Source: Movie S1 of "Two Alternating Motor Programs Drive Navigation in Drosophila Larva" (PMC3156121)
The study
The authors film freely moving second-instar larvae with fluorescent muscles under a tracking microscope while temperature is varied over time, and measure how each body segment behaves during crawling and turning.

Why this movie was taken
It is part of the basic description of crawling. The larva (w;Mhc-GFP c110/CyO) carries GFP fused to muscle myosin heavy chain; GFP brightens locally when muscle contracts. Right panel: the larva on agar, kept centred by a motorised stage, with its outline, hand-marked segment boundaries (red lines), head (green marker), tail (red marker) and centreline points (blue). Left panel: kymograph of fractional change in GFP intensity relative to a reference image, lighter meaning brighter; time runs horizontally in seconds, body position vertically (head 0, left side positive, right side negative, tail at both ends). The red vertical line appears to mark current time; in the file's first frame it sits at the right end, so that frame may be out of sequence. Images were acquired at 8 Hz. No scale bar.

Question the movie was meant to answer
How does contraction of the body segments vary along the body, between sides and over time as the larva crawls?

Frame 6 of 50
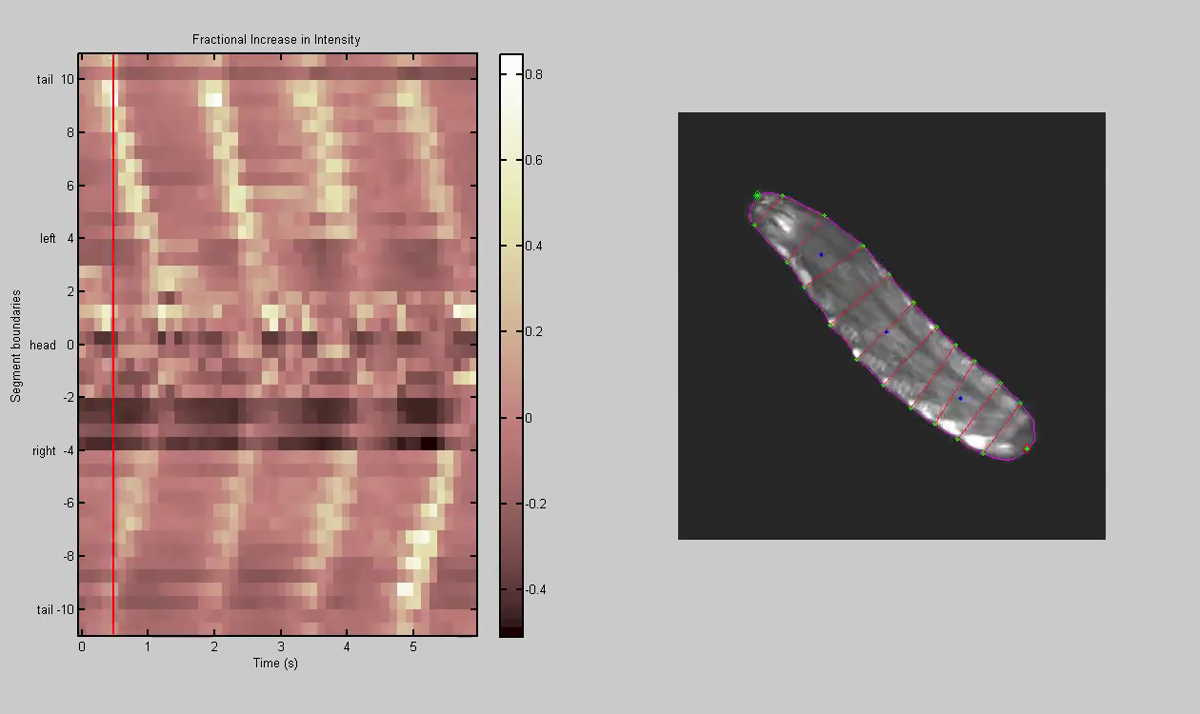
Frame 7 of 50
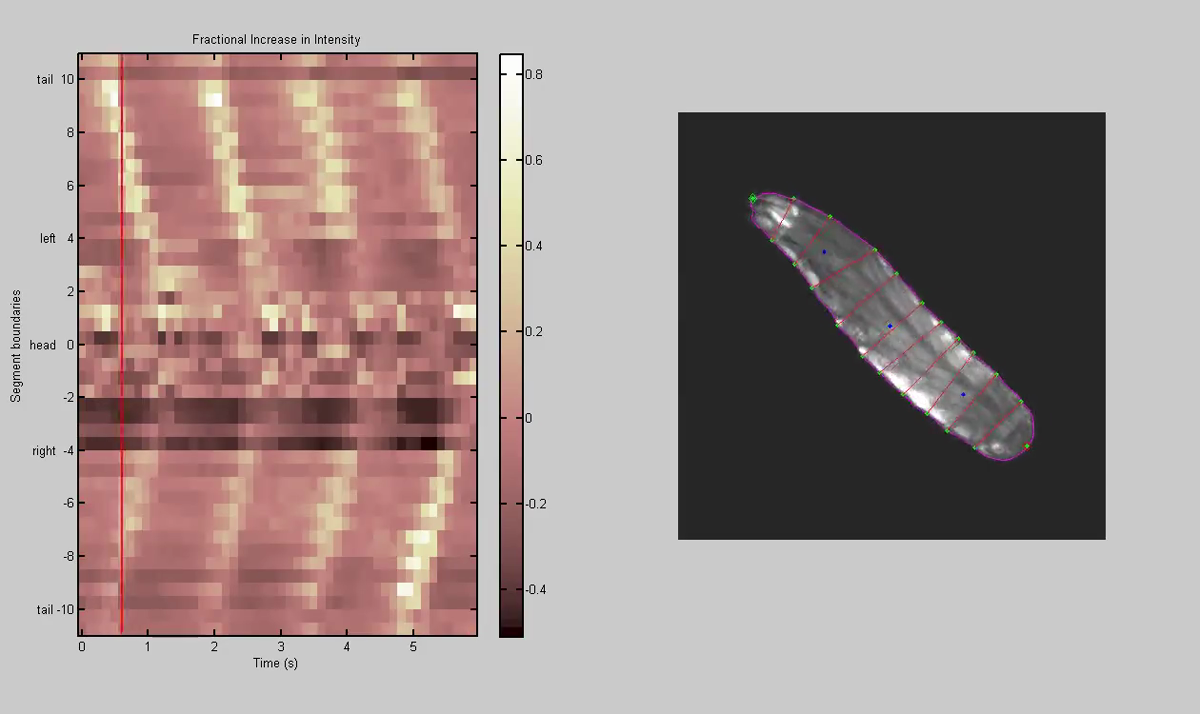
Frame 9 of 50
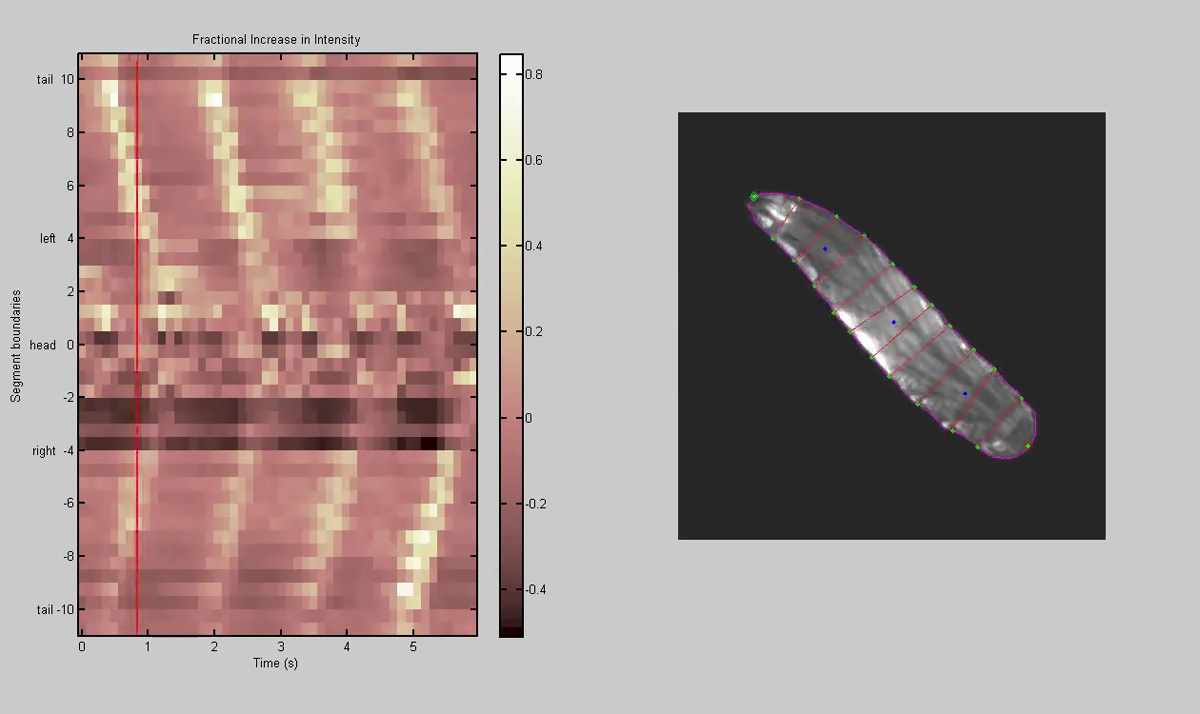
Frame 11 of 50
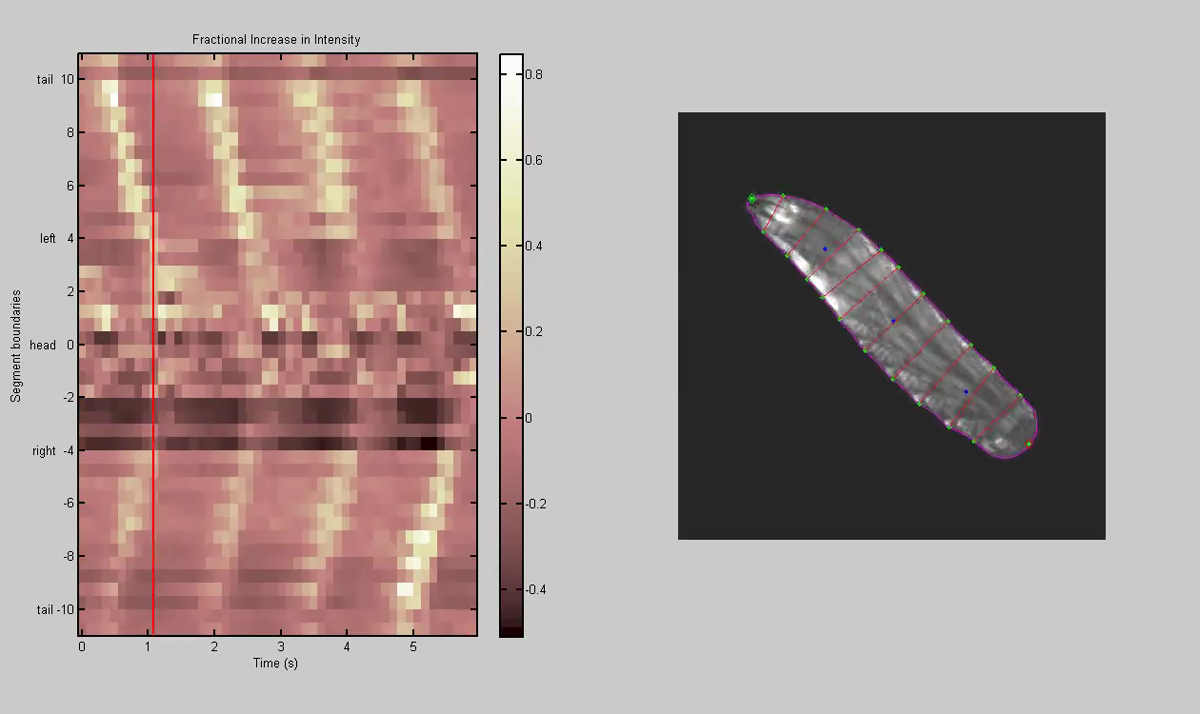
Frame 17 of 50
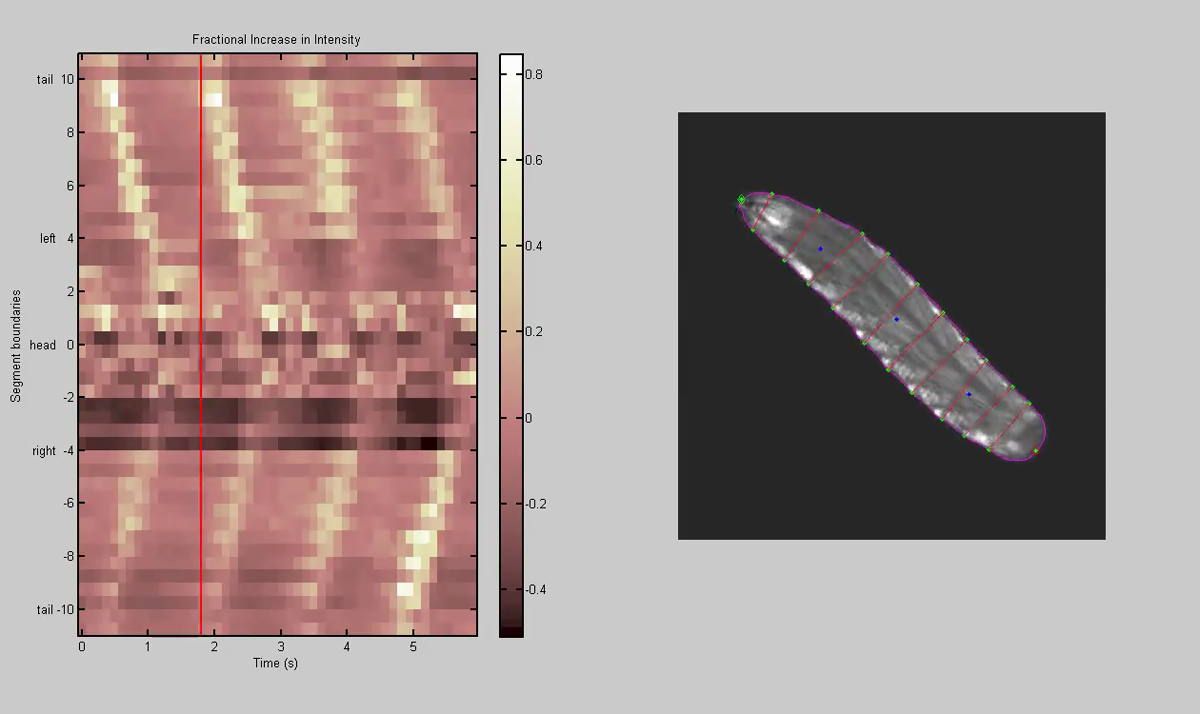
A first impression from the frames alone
The head has its own movement cycle, with two shortenings per stride. Seen: the foremost segment shortens briefly as the tail contracts (frames 6, 19, 30, 42), re-extends while the wave crosses mid-abdomen, then shortens again before the thorax has closed (frames 11, 26, 36-37, 49). The bright internal muscles approach the tip and then draw back. The first shortening comes when the body wave is at the opposite end, so it is not simply that wave arriving. Established: larvae move the head skeleton and mouth hooks during crawling. Inference: separate head motor drive phase-locked to the trunk, with passive fluid displacement as the alternative.

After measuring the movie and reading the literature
Larval head muscles shift once per crawling stride
In one crawling fly larva the bright head muscles moved toward the tip and back in each of three full strides; a claimed second shortening of the head per stride rests mainly on hand-drawn marks and did not repeat in two other clips.

A crawling fly larva moves by a squeeze travelling from tail to head. The first reader saw the foremost segment shorten twice per stride and proposed separate motor control of the head. The tests that could decide this, blind retracing, side-view tracking of the mouth hooks and silencing of head muscles, cannot be run on these files.

What is seen comes from one larva and three complete strides. In the hand-drawn marks the first segment is short at 4 of 4 tail contractions (20-22 px, against 34-42 px at mid-wave) and short again after 4 of 4 waves. Neither component of that signal is significant (p=0.07 and 0.08). The marks are also unreliable: the first boundary lies now before, now behind the bright head muscles, and in Movie S2 the length runs 53, 22, 45 px over three frames.

Two measures avoid the segment marks. The head muscles move toward the tip while the wave crosses mid-body in 3 of 3 complete strides (2.4 px, p=0.001), weakly at the fourth wave. A smaller second component is present (p=0.009), but it comes from forward movements two to four frames before the tail peak. At tail contraction itself the muscles are far from the tip, which speaks against a tip simply drawn in. The outline is blunt at 4 of 4 tail contractions, yet its twice-per-stride component is not significant (p=0.12).

The double shortening repeats in 0 of 2 testable movies. Even the single muscle excursion is not significant there (S2 p=0.08; S3 p=0.69), although S3's head is at the image edge and strides are few. I therefore claim it for this larva only.

The simplest account is the known crawling cycle, with the extra shortening largely a marking effect. Active drive, passive fluid movement and head tilt cannot be separated in one top view at 8 Hz.

The source paper plots this segment in Fig. 3, says frontmost motions may be complicated and warns that the triangular shape makes length unreliable. Fig. 4 was read about in the text but not viewed. The nearest work I opened, a 2023 study, defines an interval from mouthpart unhooking to tail contraction and argues for independent control of head extension. What would be left as new, a second first-segment shortening, is not established by this clip.

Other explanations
The probabilities overlap; these are not exclusive.

1. Hand-marking and triangle-shape artefact as the main source of the onset shortening: 0.5. FOR: the paper warns of it for T1; S2 T1 length goes 53, 22, 45 px in frames 49-51; muscles do not come nearer the tip when T1 is marked short. AGAINST: the lows recur at 4 of 4 tail contractions and the mark-free outline also blunts there.

2. Separate head motor drive locked to the trunk (first reader): 0.3. FOR: muscles move while the wave is mid-body; feeding head muscles have their own nerves. AGAINST: no neural test; not repeated in S2 or S3; mechanics would look the same.

3. Passive fluid or gut displacement: 0.25. FOR: timing within 1-2 frames of tail contraction. AGAINST: forward-pushed fluid should lengthen the tip, but it is marked shorter; gut not visible.

4. Head tilt or focus change in a top view: 0.2. FOR: tilt would shorten and blunt the projected tip. AGAINST: nothing decisive; untested.

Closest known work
NEAREST: PMC10409504 (opened; eLife 2023). It splits the stride into a wave phase and an interwave phase, from mouthpart unhooking to tail-contraction onset, cites Heckscher 2012 for head extension with tail contraction, and argues for independent control of head extension. Same: a head phase locked to the stride. Left as new: only a possible second first-segment shortening, not found in the passages read and not established here.
PMC9199175 (opened): piston model, head and tail move together.
PMC3616270 (opened): head and thorax move differently and between waves; excluded from its analysis.
PMC4637366 (opened): fictive waves; T1 and the head centre not analysed.
PMC11265794 (opened): mouth hooks detach or drag and replant in headsweeps.
PMC4529123 (opened): nerves for mouth hooks and head tilting in feeding.
Only passages, not whole papers, were read. Heckscher 2012 was not opened.

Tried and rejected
Measurements against the reading kept: fourth wave weak in S1 (37-38 px); S2 muscle once-per-stride p=0.08; S3 muscle once-per-stride 0.44 px, p=0.69; S3 first-segment length once-per-stride p=0.17 and tip width p=0.12, so S3 does not prove a single cycle either.
Against the double cycle: S2 twice-per-stride muscle p=0.54, tip width p=0.57, marks p=0.39; S3 p=0.25, 0.16, 0.92.
For it: S1 muscle p=0.009.
Body length has a significant twice-per-stride component in S1 (p=0.015) and S3 (p=0.006), not in S2 (p=0.84). It reflects an unevenly shaped length cycle and is not a head measure.
Method failures: first centroid contaminated by side-wall muscle; leading edge too noisy; mark detection failed at frames 9 and 25 in a check, handled; S4/S5 spikes and no aligned strides; S2 crops in checks missed the head, a check shows it; S3 head at the panel edge. Ground-fixed motion is not recoverable. A null from S2 or S3 is weak evidence with two or three strides each.

